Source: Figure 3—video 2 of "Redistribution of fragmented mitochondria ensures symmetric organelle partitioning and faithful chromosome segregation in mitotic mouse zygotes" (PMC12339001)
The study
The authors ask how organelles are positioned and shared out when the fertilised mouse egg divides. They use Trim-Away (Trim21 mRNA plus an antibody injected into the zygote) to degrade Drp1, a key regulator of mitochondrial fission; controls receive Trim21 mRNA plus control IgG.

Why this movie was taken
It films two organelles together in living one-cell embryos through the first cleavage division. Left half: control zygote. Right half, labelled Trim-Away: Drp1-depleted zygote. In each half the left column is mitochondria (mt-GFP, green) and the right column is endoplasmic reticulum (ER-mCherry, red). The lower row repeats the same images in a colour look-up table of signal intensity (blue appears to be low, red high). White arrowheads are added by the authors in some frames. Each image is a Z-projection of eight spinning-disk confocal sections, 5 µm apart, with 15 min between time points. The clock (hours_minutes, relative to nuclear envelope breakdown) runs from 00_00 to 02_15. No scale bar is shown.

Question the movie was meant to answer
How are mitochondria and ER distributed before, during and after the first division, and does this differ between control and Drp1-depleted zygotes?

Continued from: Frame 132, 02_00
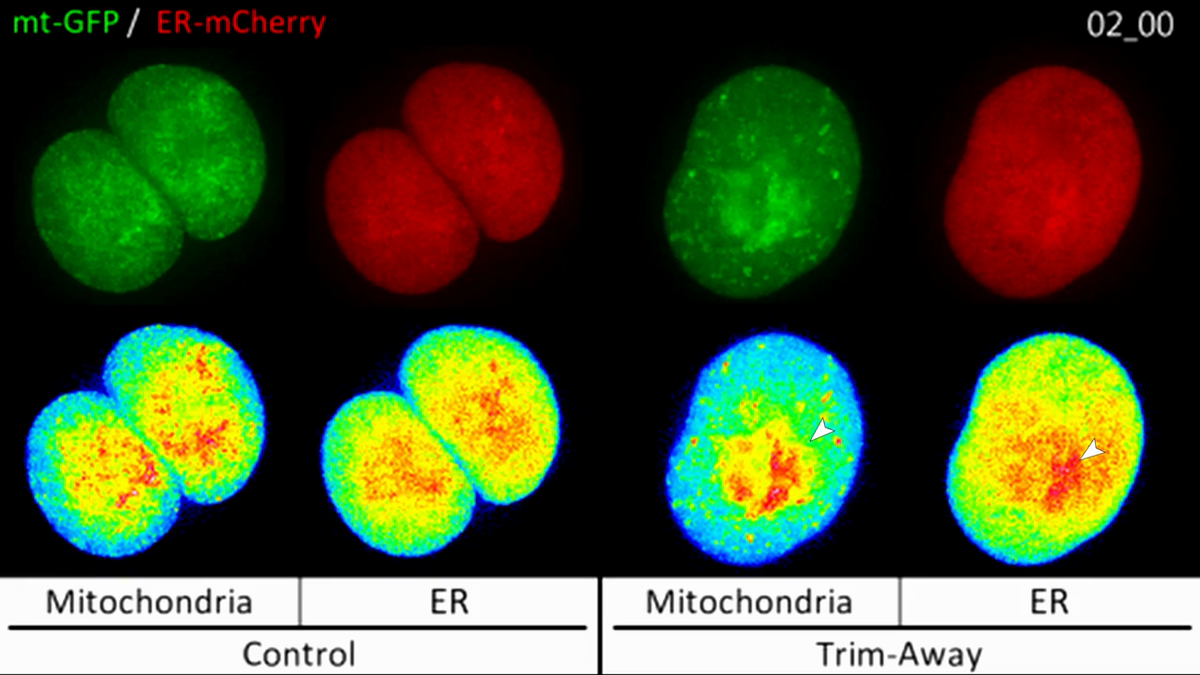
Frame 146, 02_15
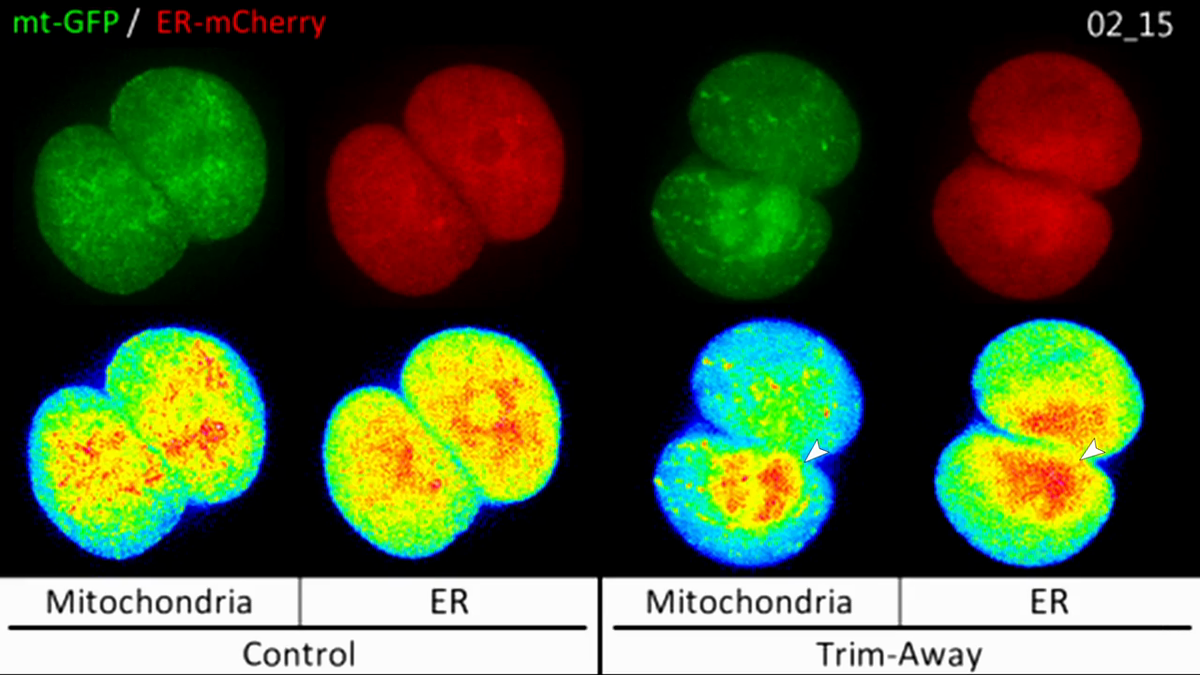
The Drp1-depleted zygote has cleaved, and its clustered mitochondria are inherited very unequally. Within one 15-minute step the shallow furrow becomes a boundary between two similar-sized daughters, although a remaining bridge cannot be excluded. The furrow passes beside the aggregate rather than visibly cutting it, so one daughter receives the two-lobed mass and with it about 98% of the brightest tenth of the mt-GFP area, while its sister gets scattered clumps and a weak central haze. Total projected mt-GFP is split less steeply, about 56:44, because dim signal fills both cells; some of that is probably dispersed mitochondria and some blur from other depths. Without fission, much of the stock probably behaves as a few large units, whose share depends on where the cleavage plane falls.

The ER is divided less unequally: its total signal splits almost evenly and both daughters have ER-mCherry enrichment facing the new boundary, but it is larger and stronger over the aggregate. Continuous ER can probably spread into both cells even while mitochondria hold some of it.

Control daughters keep fine-grained mitochondria, and in one, ER now rings a round, dim area, probably a re-forming nucleus.

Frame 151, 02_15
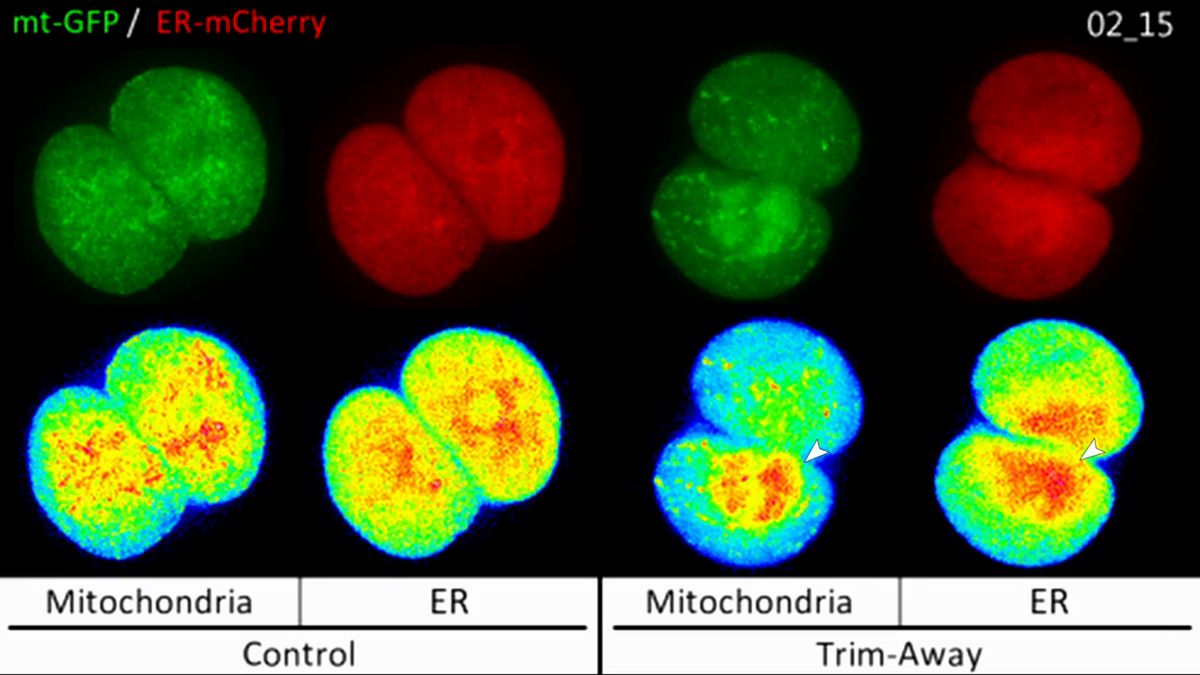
Neither embryo has advanced: the clock still reads 02_15 and both organelles keep the same pattern, so this is one time point held on screen. It cannot show whether the Drp1-depleted daughters' imbalance persists or is later corrected.

The end state still separates the two organelles. Control daughters share fine-grained mitochondria and ER roughly in proportion to their size, whereas one Drp1-depleted daughter holds nearly all the aggregate and its sister keeps a sizeable ER patch but only scattered mitochondrial clumps and dim, diffuse signal. ER inheritance is therefore only partly tied to mitochondria, probably because spindle-linked recruitment and the ER's own continuity also distribute it.

No clear round, ER-ringed area is visible in the Drp1-depleted daughters, unlike one control daughter. Since this embryo furrowed about one time point later, that probably reflects its lag rather than failed nuclear re-formation. With one embryo per condition, the aggregate's position beside the furrow could also be partly chance.

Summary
Small mitochondria kept apart by fission can be shared between daughters because they lie in loose bands on both sides of the presumed spindle and the furrow crosses them, whereas the ER, a continuous network, is reorganised into a border around it. The control zygote shows both. Its mitochondria stay fine-grained throughout, richer in and around the spindle region than near the cortex. Its ER moves from around two pronuclei (00_00) to one merged zone (00_30) and then a sharp oval shell with one faint flank (01_00), denser at one end by 01_15. It furrows at 01_45, has two similar-sized daughters by 02_00, and one daughter's ER rings a probable new nucleus at 02_15.

The Drp1-depleted zygote starts with mitochondria already clumped in a lopsided central mass, and its richest ER overlaps that mass. The mass barely changes until 01_45, while the ER forms only a faint, incomplete border (01_00) and a small second patch (01_30). The zygote begins furrowing at 02_00, about one time point late, as the mass becomes two-lobed with both lobes mainly in the same prospective half. By 02_15 one daughter holds nearly all of it. Lost fission probably turns many dispersible units into a few large ones.

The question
Before division, control mitochondria are fine-grained and loosely gathered around the presumed spindle, and the ER borders it; afterwards both are shared roughly in proportion to daughter size. In the Drp1-depleted zygote, mitochondria and the richest ER lie together on one side before and during mitosis. One daughter then inherits the cluster, with about 98% of the brightest tenth of the mt-GFP area, against about 62% for the larger control daughter. Total projected mt-GFP is split only about 56:44, because dim signal, part dispersed mitochondria and part blur, fills both cells. ER reaches both daughters nearly equally in total but is stronger over the mass.

The movie answers descriptively and clearly for these two embryos: 00_00 and 01_00 show the early difference, 01_30 the lopsidedness before furrowing, and 02_00–02_15 the partitioning. It answers only partly in general, because one embryo per condition cannot show how often inheritance is unequal, projections are a poor measure of total mitochondrial content, and overlap in them does not prove that mitochondria hold the ER.

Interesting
1. The control ER becomes much denser at one end of its oval (01_00–01_15, held to 01_30), while one flank stays faint, then evens out by 02_00. The presumed spindle poles may differ in microtubule density or ER capture, or the spindle may tilt in depth. Confidence is low to moderate; label tubulin and image in full 3D. Depolymerising microtubules and, separately, inhibiting dynein would test the carrier, since ER reaches spindle poles without dynein in Drosophila (PMC6713755, PMC6932760).

2. The mitochondria-poor Drp1-depleted daughter keeps a strong ER patch facing its sister (02_15). ER may be recruited there by spindle-midzone remnants, independently of mitochondria. I am confident of the patch, not its cause; label midzone microtubules and use photoactivatable ER to learn whether it is inherited or gathered locally.

3. The aggregate, nearly still for most of mitosis, becomes two lobes with a pale cleft along the division axis as the cell elongates (02_00), and remains so at 02_15. Spindle or cortical forces may deform but not disperse it, or separating chromosomes or a re-forming nucleus may occupy the cleft. In another Drp1-depleted zygote from this study, with labelled chromosomes, one chromosome set comes to lie against the mass after anaphase. The reshaping is clear, its cause uncertain; label chromosomes and tubulin, image faster, and restore Trim21-resistant Drp1.

